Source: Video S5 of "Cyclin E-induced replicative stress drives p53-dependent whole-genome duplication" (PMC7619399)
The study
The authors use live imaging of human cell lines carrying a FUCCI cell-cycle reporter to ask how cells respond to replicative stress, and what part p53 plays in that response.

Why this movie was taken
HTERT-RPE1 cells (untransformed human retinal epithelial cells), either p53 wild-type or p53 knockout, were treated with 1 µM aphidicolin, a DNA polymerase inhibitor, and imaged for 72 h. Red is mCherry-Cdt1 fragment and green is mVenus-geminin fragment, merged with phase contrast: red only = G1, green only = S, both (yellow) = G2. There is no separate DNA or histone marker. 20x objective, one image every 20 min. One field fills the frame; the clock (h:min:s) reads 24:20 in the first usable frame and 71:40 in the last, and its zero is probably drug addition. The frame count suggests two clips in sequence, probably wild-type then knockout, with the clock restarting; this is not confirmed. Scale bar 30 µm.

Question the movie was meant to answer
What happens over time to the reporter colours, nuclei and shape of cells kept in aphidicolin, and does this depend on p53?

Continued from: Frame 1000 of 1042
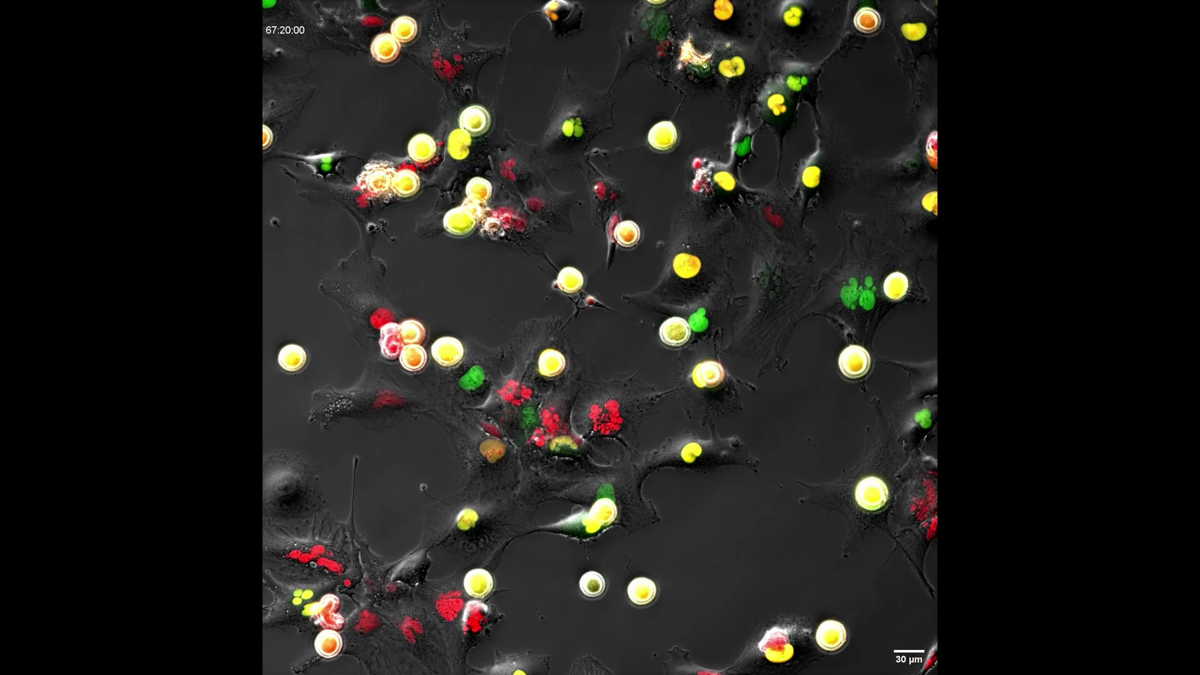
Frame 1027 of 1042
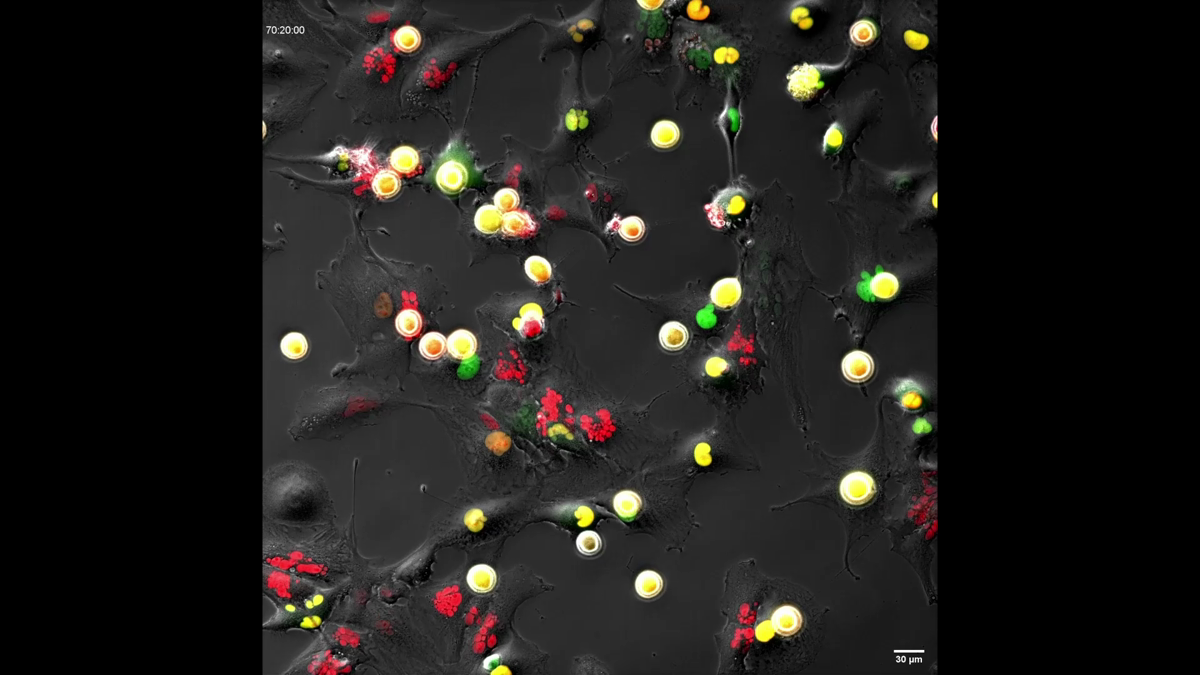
Exit now slightly outpaces entry, so the knockout cells' rounded pool slips to about twenty-six. At least three rounded cells become Cdt1-rich at about 68:00-69:20 and flatten with fragmented Cdt1-only nuclei by 70:20. Several cells already contracted and Cdt1-only at 67:20 also respread this way, but another remains contracted more than two hours after losing geminin, so APC/C activation does not guarantee prompt respreading. No clear daughter pairs form in this interval, again favouring slippage or failed segregation.

Entry continues: one double-positive nucleus is intact at 68:20, its reporters fill the flat cell at 68:40, and the cell is contracted by 69:20. A lobed cell takes the same step but is heavily blebbed by 70:00 with geminin still present, so it may be dying soon after entry. A thin Cdt1-only cell shrinks to a blebbed remnant by 70:00, consistent with death after exit.

One compact Cdt1-only nucleus fades sharply between 69:20 and 70:20, suggesting CRL4-Cdt2 activation at S-phase entry, though clear geminin accumulation is not yet visible. It is probably the nucleus that lost geminin without rounding at about 50 h, although rounded neighbours hide it for part of the time.

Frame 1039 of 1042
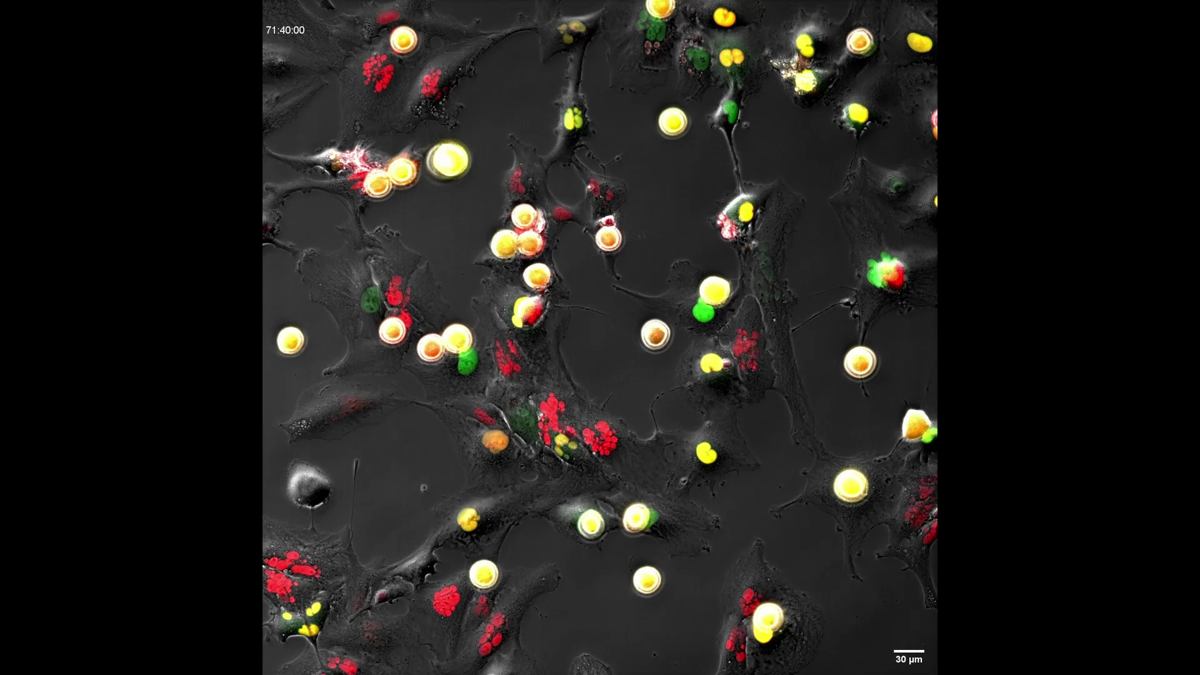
The knockout cells end the movie still cycling through damage, with mitotic entry and exit near balance and roughly two dozen or more cells still rounded. One double-positive cell contracts after 71:00 and is nearly round by 71:40. One long-rounded cell beside a lobed geminin-positive nucleus loses geminin and blebs from about 71:00, becoming Cdt1-rich without a visible daughter pair, as expected when APC/C ends a stalled mitosis. The heavily blebbed geminin-positive cell now collapses into debris, strengthening my reading that it was dying.

The compact nucleus that was fading at 70:20 completes its S-phase entry: it briefly holds both reporters, loses Cdt1 by about 71:00 and stays dimly geminin-positive, consistent with CRL4-Cdt2 activation on replicating DNA. If it is the nucleus that withdrew at 50 h, a G1-like state reached without mitosis lasts only about 20 h when p53 is absent. It also confirms that not every double-positive nucleus is G2.

At the matched time, wild-type cells were flat, undivided and overwhelmingly Cdt1-only. p53 is therefore dispensable for the initial block, but it is needed for most cells to withdraw instead of entering mitosis and often fragmenting their nuclei. p21 is the likely effector but was not imaged.

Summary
Aphidicolin stalls replication forks. By 24:20 about 80% of nuclei in both genotypes are geminin-positive and Cdt1-negative, an S-phase block that does not need p53 and probably depends on ATR-Chk1.

Wild-type cells then leave the cycle without a visible mitosis. They stay flat while geminin disappears, mostly between 42 and 58 h, and Cdt1 builds up in single oval nuclei. Each cell takes about 2.7 h to lose geminin. Late converters follow to about 69 h, and nearly all cells are Cdt1-only at the end. Early APC/C-Cdh1 activation through p53-p21 is the likely mechanism; DNA-damaged RPE1 cells collapse from G2 to G1 in this way, with similarly slow geminin loss (PMC12316910).

Knockout cells are already in mitosis at 24 h. At least four early mitoses, at 24-25 h and 32-33 h, split into two Cdt1-only daughters, some with damaged nuclei. Later, most geminin-only nuclei regain Cdt1 while keeping geminin, then round up, with a burst at 51-54 h. Rounded cells rise to just over thirty by 64 h and remain at two dozen or more at 71:40. Many stall for hours, then lose geminin and flatten around fragmented Cdt1-only nuclei, usually without a daughter pair. Some of these re-enter S phase; others die, clearly from about 65 h.

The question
The movie answers the question clearly for cell fate and partly for mechanism. Wild-type cells go from geminin-only to Cdt1-only, spread and flat, with intact nuclei (frames 91, 211, 331, 451, 517). Knockout cells share the initial block but go from geminin-only to double-positive, round up, and become Cdt1-only, a few by dividing and most with fragmented nuclei (613, 733, 811, 928, 1039). So fate depends on p53: most cells need it to withdraw instead of attempting mitosis. One knockout cell lost geminin without rounding at about 50 h, and probably re-entered S phase about 20 h later, so p53 may also be needed to keep cells out. The movie shows one field per genotype, no untreated control and no first 24 h. It images neither DNA, p21 nor APC/C, so mitotic slippage and p21's role remain inferred.

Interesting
1. Wild-type cells stay arrested for days, then lose geminin over 2-3 h at widely staggered times, often passing through a dark gap before Cdt1 returns. The timing suggests that each cell crosses a threshold, such as p21 level, separately. The kinetics are fairly certain and slower than the 30 min of normal mitosis (PMC12316910); the cause is not shown. Test: endogenously tagged p21 with a CDK2 sensor, plus p21 or Cdh1 loss.

2. Knockout cells regain Cdt1 before mitosis although the polymerase inhibitor is present. PCNA may leave chromatin because slow replication finishes or because forks collapse; declining drug activity is another possibility. The early mitoses tended to divide and the later ones to stall, which may mean that damage builds up with time in the drug. The Cdt1 gain is clear, but its meaning is uncertain, since some double-positive cells were entering S. Test: live PCNA imaging, EdU, DNA content and drug replenishment.

3. Failed mitosis does not end the cycle without p53. One cell spent about 8 h rounded, flattened with a fragmented nucleus at 33 h and turned geminin-positive at about 55 h; both daughters of a division at 32:40 also entered S phase, about 11 and 20 h later. Lobed cells can also round up again. Repeated failed cycles could build polyploidy. Re-entry is fairly sure; a second mitosis in a followed lineage was not seen. Test: histone-labelled lineage tracking with EdU and end-point karyotyping.

